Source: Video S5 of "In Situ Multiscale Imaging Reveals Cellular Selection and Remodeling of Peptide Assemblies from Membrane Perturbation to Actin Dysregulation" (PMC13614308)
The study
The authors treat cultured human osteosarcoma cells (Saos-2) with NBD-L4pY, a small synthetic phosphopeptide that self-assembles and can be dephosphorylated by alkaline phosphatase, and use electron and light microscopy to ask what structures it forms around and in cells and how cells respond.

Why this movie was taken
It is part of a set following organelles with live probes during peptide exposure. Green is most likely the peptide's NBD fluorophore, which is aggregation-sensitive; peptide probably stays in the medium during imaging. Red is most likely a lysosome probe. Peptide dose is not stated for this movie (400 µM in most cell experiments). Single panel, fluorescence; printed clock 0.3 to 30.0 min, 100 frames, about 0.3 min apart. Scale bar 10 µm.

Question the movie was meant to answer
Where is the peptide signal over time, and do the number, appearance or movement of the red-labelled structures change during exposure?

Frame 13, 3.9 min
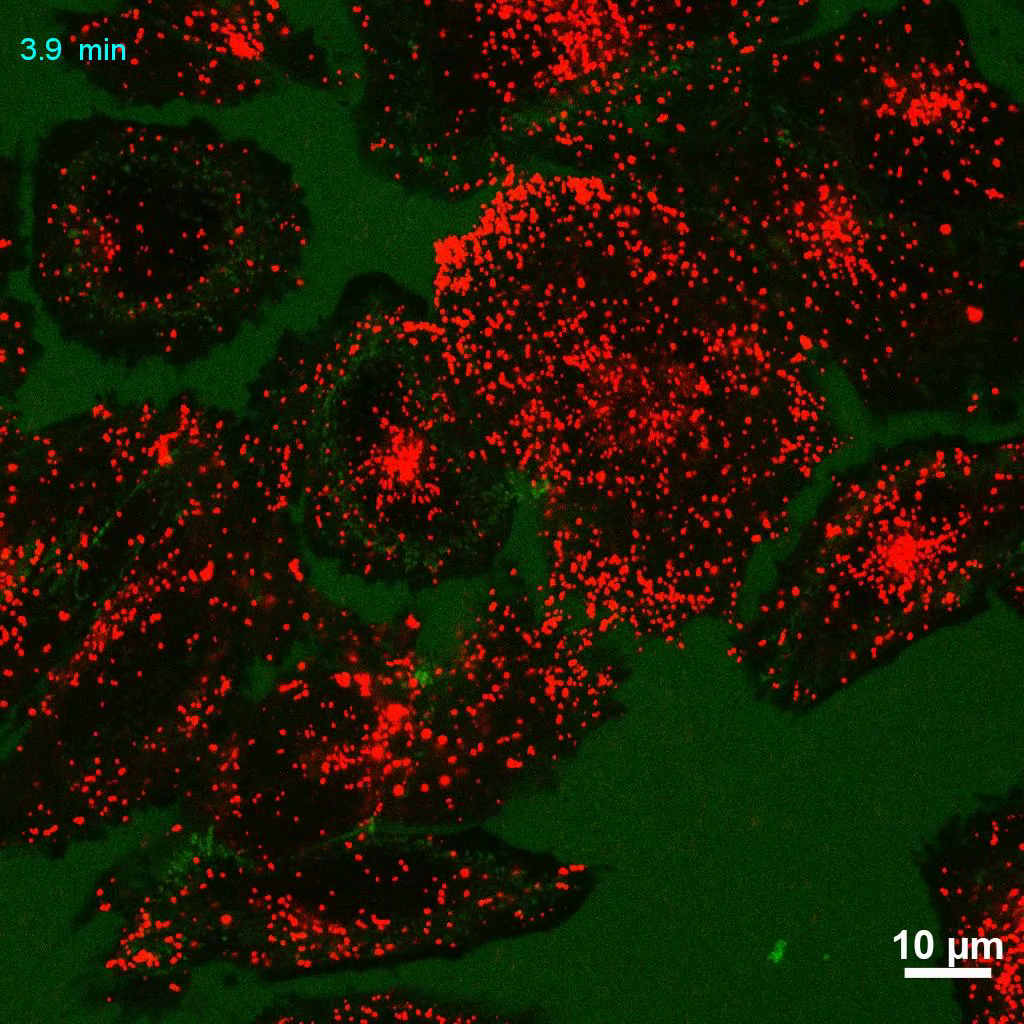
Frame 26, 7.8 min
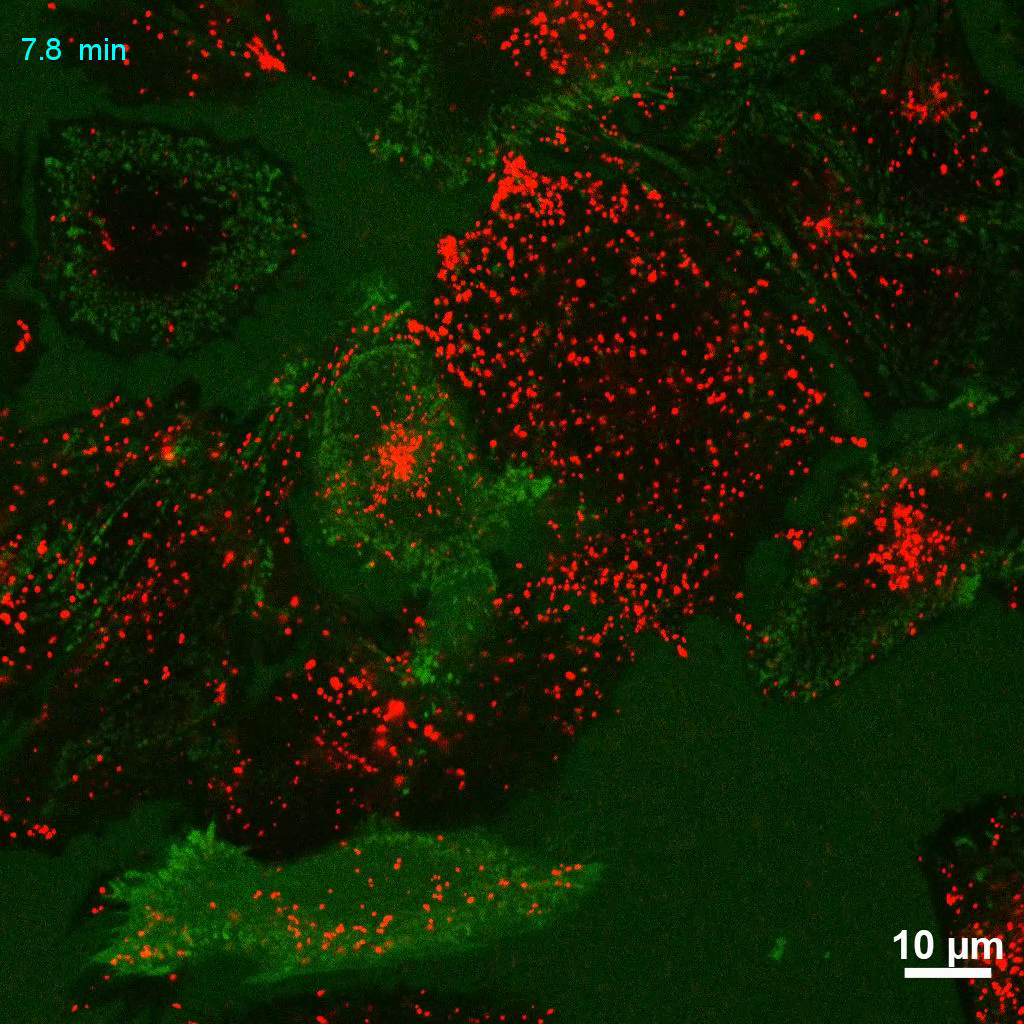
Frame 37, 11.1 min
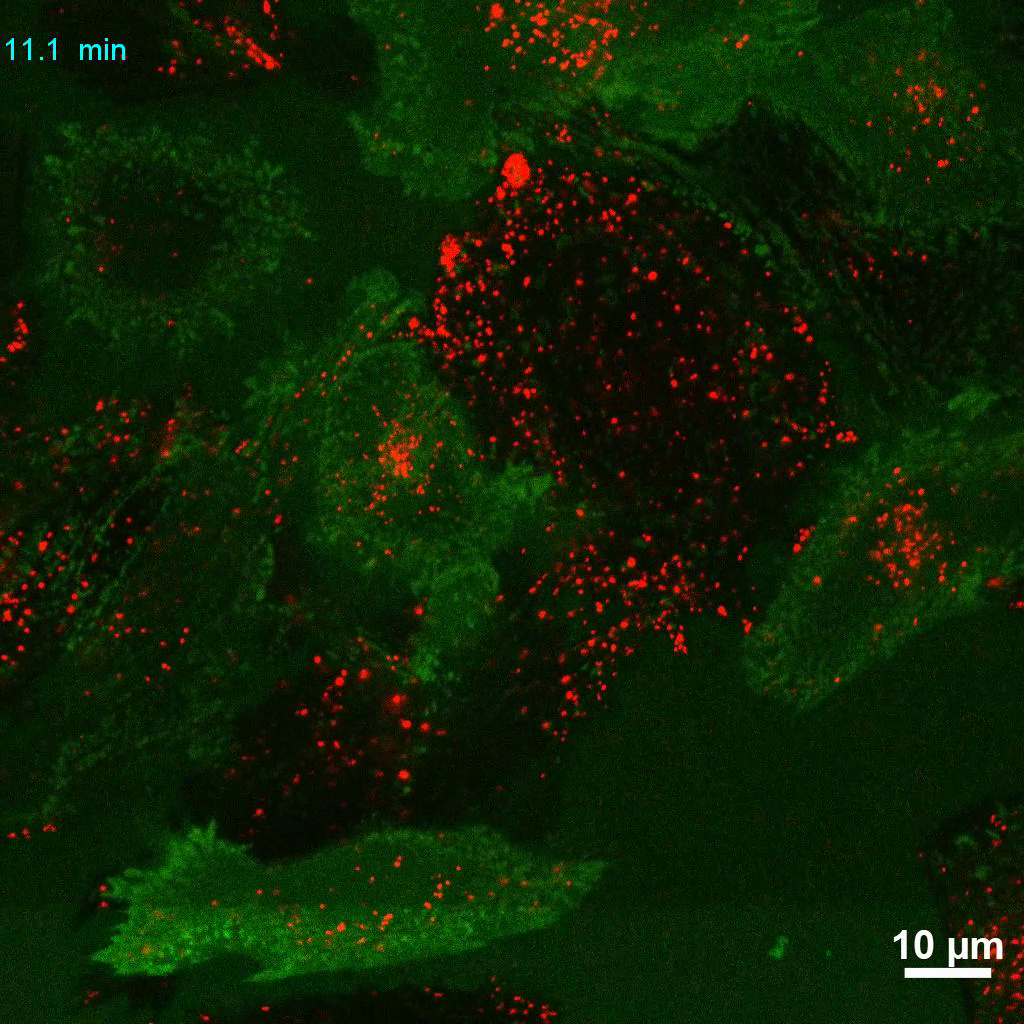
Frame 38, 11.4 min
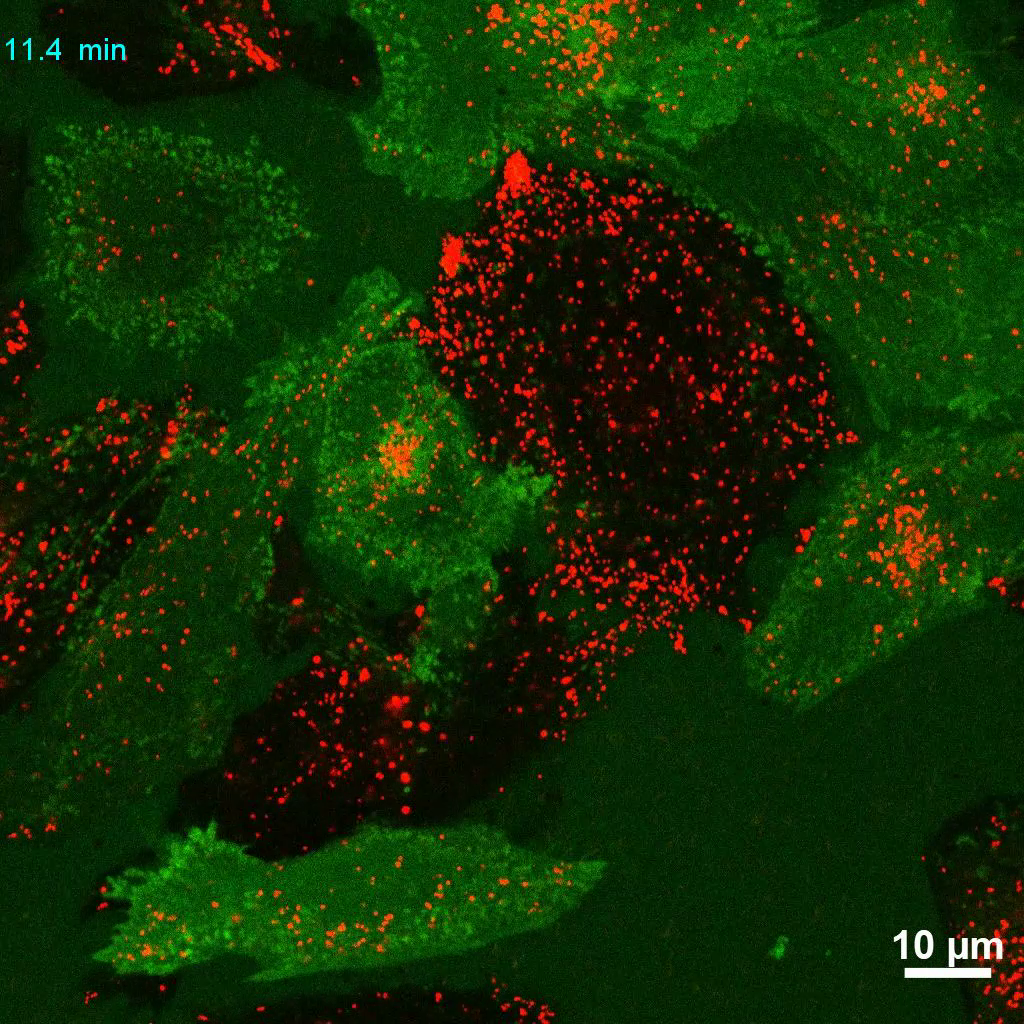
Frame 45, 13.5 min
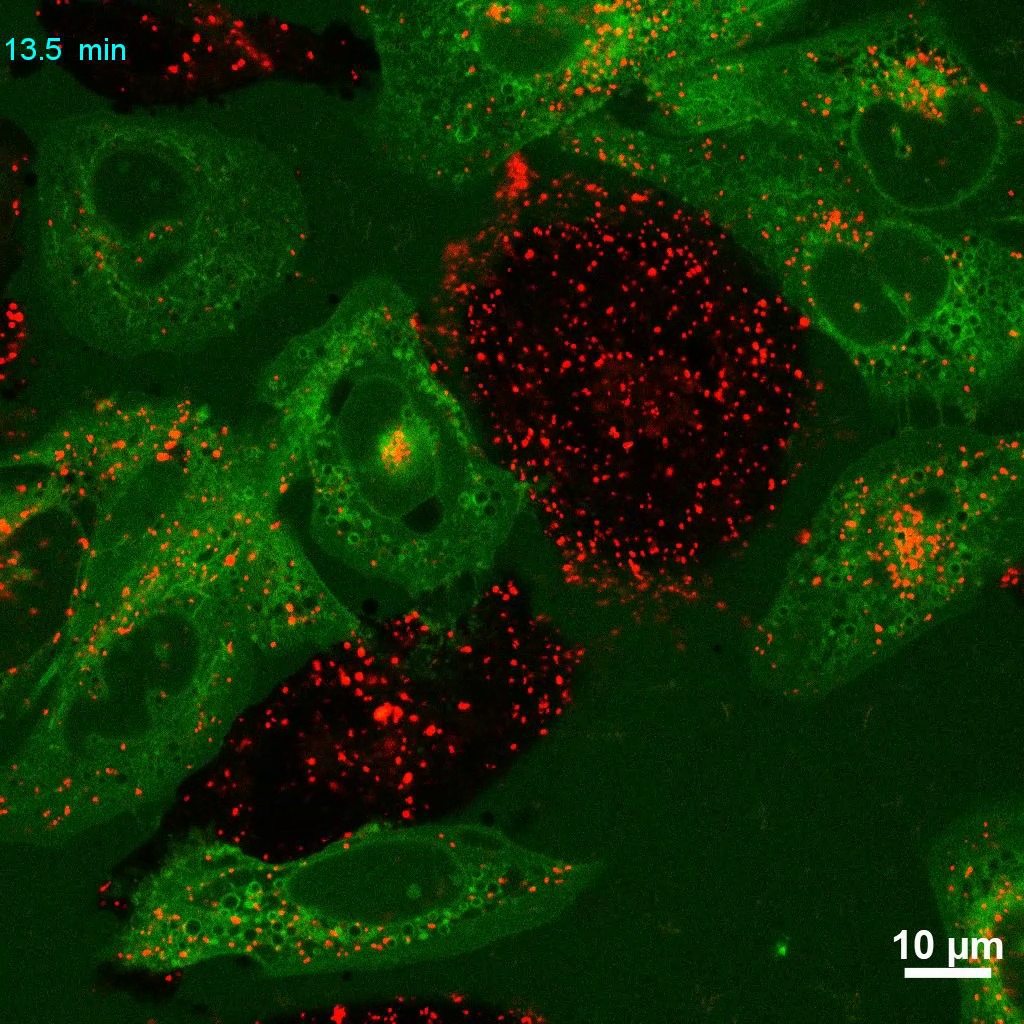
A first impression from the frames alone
Early peptide deposits on a cell appear to predict how soon its membrane fails. Seen: NBD-L4pY specks and streaks appear by 3.9-7 min on the middle, rounded, right-hand and spindle-shaped cells, which are among the first to fill (about 6-12 min). The large cell carries few deposits and reaches medium level only near 28-29 min. The upper-left cell, also poor in deposits, still mostly excludes peptide at 30 min. Established: Saos-2 cells carry surface alkaline phosphatase, and dephosphorylation favours assembly. Inference: breach may require a threshold load of surface assembly, so neighbours in one bath fail 20 min apart. The ranking is by eye. Focus affects speck visibility, and the upper-right cells, with only streaks, also fill at about 11 min.

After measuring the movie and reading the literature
Cells with few early specks mostly fill late
In two movies, most of the cells that were last to fill with the peptide had gathered few peptide specks in the first 3-5 minutes, but the specks do not rank the other cells and no fixed amount marks the moment of filling.

The tests that would show cause (phosphatase activity per cell, an inhibitor, a non-assembling peptide, z-stacks, a separate leak dye) do not exist in this data. What follows is a correlation.

Saos-2 cells in one bath of an assembling phosphopeptide do not take it up together. The spindle cell fills by 6 min, the large cell reaches medium level only near 30 min, and the upper-left cell never does. The first reader proposed that early specks forecast the order, through a threshold load of surface assembly.

The coarse pattern holds. At 3.6-4.2 min the four late cells of 14 are the four with least speck growth (rho -0.64, permutation p 0.007). The split is clean in only one of three time windows. Among the ten earlier cells there is no ranking (rho -0.02), and the seven cells the reader did not name show no trend in the expected direction (+0.40, p 0.38). The far-left cell has most specks but fills at 13.5 min; the lower-left has few and fills at 11.4. The focus jump at frames 38-39 comes after the load windows.

The membrane-dye movie (Video S4) is a larger test. Of its ten regions with least early specks, seven filled after 20 min or not at all; of the other twenty, two did. Rho is -0.64 over 30 regions, and -0.56 after removing diffuse green and red label. But late regions cluster on the left: control for position gives -0.40 to -0.48, and the right-hand 22 alone give -0.34 to -0.37, not significant. Video S7 agrees in direction with one late cell of five. Video S6 was not measured.

The threshold is not supported. Load shortly before filling spans fivefold, and some regions that never filled carried more than any that did. Peptide heaped around the rim has no significant predictive value. The simplest account is that specks are an early stage of uptake in cells that capture peptide faster. One low focal plane cannot tell whether they lie outside or inside; the paper describes intracellular cortical assemblies at 5 min. A position effect remains possible. ALPL staining is uneven between fixed cells but does not obviously match peptide.

The paper shows this field in Fig S8C and specks before entry in one cell in Fig S7. Main Fig 4 could not be viewed. I found no per-cell timing in what I read. A related Saos-2 study reports a dose threshold for rupture. This is a modest new case of a known sequence: few early specks usually go with late filling, in two movies, cause unknown.

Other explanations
1. A threshold load of surface assembly causes breach (first reader): about 8%. For: late cells have low early load. Against: in Video S4 load about 2 min before filling spans 0.69-3.57 (CV 0.41), and the 7 regions unfilled at 30 min carry 0.5-4.4 at about 22 min. Deposits around the cell rim do not predict filling (rho -0.25, p 0.18 early; +0.35, p 0.06 at 9-12 min). Caveat: one plane, so the true total could still have a threshold.
2. Specks are peptide already inside (endocytic or cortical) or slight early leak, so load and filling are one process read twice: about 22%. For: the paper places a rim and dispersed assemblies inside cells at 5 min; early diffuse signal also predicts filling (rho -0.54); partial correlation fades by 5.4-6.6 min. Against: -0.55 after removing diffuse signal at 3-4.8 min. Overlaps the best reading.
3. Position or optics (basal contact, thickness, local peptide or light gradient): about 20%. For: x predicts filling; right-hand part alone not significant; low focal plane. Against: trend survives control for x; cell area has no effect (rho 0.06).

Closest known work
Nearest opened: PMC13614308 (source): same movies, same sequence of cortical accumulation then entry. Left as new: the per-cell association, its failure to rank early cells, and no shared load at filling.
PMC13067268 (opened at passages): ALP-driven filaments of another peptide breach Saos-2 membranes, with a threshold dose between 10 and 50 uM; population level, no per-cell load in passages read.
PMC6586821 (opened at passages): phosphorylated lipid-DNA anchors about 1.9-fold more on high-ALP HepG2 than low-ALP U-2 OS cells; compares cell lines, not neighbours, no filling.
Not opened, abstract openings only: PMC13013439 (phosphatase-localised assembly on vesicles); PMC5021996 (labelled cathelicidin-2 binds E. coli, then permeabilises it).

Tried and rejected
First load measure gave rho -0.10 to -0.20 because the printed clock lay over the upper-left cell; masked in a check. Rim deposits and cell area as predictors: null. Fixed load at filling: not supported. A check returned no output; a leaner version ran as a check. Many windows and subsets were tried in a check (rho from -0.80 to +0.52 across subsets), so its single p values are exploratory. Some Video S4 regions may hold two cells. Video S6 was not measured. Six of ten literature searches were used; none returned a per-cell study of load and filling for this peptide class.
Correction to my first version: it misstated the search count and the number of supplementary pages viewed, and omitted the two overlapping windows and the n=12 and seven-cell subsets.

